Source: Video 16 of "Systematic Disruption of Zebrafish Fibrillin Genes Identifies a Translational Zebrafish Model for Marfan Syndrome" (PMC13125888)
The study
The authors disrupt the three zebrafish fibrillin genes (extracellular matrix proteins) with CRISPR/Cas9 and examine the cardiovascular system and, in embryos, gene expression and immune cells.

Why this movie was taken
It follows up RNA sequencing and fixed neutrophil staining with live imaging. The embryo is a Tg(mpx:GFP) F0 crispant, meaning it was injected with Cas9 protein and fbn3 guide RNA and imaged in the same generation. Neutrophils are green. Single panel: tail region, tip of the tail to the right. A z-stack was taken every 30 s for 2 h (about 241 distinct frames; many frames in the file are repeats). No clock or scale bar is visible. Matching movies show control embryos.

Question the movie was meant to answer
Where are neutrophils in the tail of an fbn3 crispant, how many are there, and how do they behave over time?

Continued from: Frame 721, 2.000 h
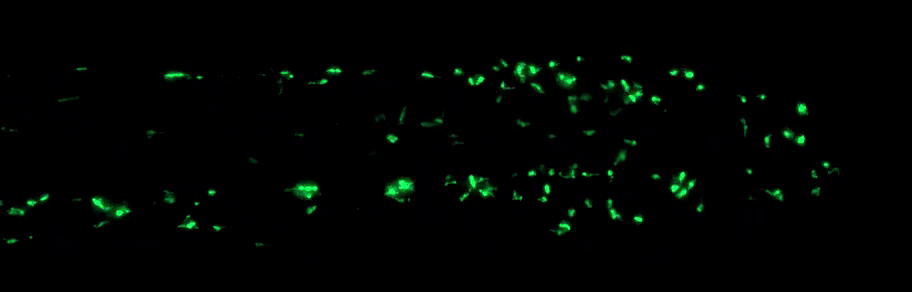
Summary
Neutrophils, reported by mpx-driven GFP, crawl by extending a protrusive front and retracting the rear, probably through actin and actomyosin. In this fbn3 crispant they occupied both body margins, the midline and the tail fin from 0 h, and moved between these territories (dorsal margin–midline exchange by 0.300 h). They drew out along probable muscle septa and rounded up when they paused. Cells in the tail half and fin typically moved five to seven times as far in four minutes as trunk-side cells.

Cells repeatedly met and separated. Most clusters lasted minutes, including tail-tip clumps near 0.26 and 0.69 h. A dorsal fin-base gathering formed at about 1.536 h, re-formed and merged, loosened by 1.942 h, then compacted again by 1.967 h. Some movement was directed: one trunk neutrophil crawled steadily tailward for over half an hour from 0.433 h, and at about 1.117–1.175 h cells moved along the dorsal fin base into the fin, whose GFP signal roughly doubled. Fin cells then used the margin as a temporary route, reaching it by 1.278 h and leaving by 1.422 h. The V-shaped midline group dispersed by 0.983 h, and ventral clusters were prominent at 2.000 h. Short-range relayed signals such as LTB4 probably contribute, but chance meetings on shared tissue tracks remain possible.

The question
The movie answers this largely for one embryo. At 0 h about 120 separate GFP-positive bodies are visible, more cells if clumps are resolved; later counts are similar or somewhat lower, but clusters, overlap and dim cells hide individuals. About six in ten lie outside the trunk-side and fin-base ventral band. In two unlabelled movies that are probably the 3-day and 2-day controls, about 50 and 75 cells show, and some nine in ten stay in the ventral band. There almost none moves more than one and a half cell diameters in four minutes, against a fifth to a third in this embryo's tail half and fin. Another matching movie, probably the 2-day crispant, is also spread and mobile. The authors report more neutrophils in the tail but a comparable number in the haematopoietic niche, which fits the excess seen outside it here. Absolute speeds cannot be given without a scale, control identity rests on file order, and one embryo per condition cannot prove that fibrillin-3 loss is the cause.

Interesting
1. Clusters arise and dissolve out of step, without a visible wound, and some ring a dim centre (0.683 h). They could be self-limiting swarms, perhaps round a dying cell, or chance contacts; at zebrafish wounds, clusters lasting under an hour also form and dissolve repeatedly (PMC8298094). I am confident of the clustering, not of its cause. Three-dimensional tracking against simulated random encounters, a cell-death dye, and LTB4-pathway inhibition in crispants and controls would separate these.

2. Some sites stay occupied while cells elsewhere turn over: a stretch of the trunk-side dorsal margin and a ventral cluster site hold neutrophils for most of the two hours, with brief loosening near 1.2–1.3 h. These could be resident cells or favoured, perhaps perivascular, stops used in succession. I am fairly sure of the sites, unsure of cell identity. Photoconverting single neutrophils with a vessel reporter would test this.

3. The trunk midline loses about two-thirds of its GFP signal between 0.6 and 1.3 h and the trunk's dorsal margin about half, whereas the trunk's ventral band ends brighter than it began. Uniform bleaching cannot explain that. Cells may return toward the haematopoietic niche, move tailward or sink out of view. My confidence in the redistribution is moderate, in its destination low. Three-dimensional tracking and CXCR4 inhibition would test it.

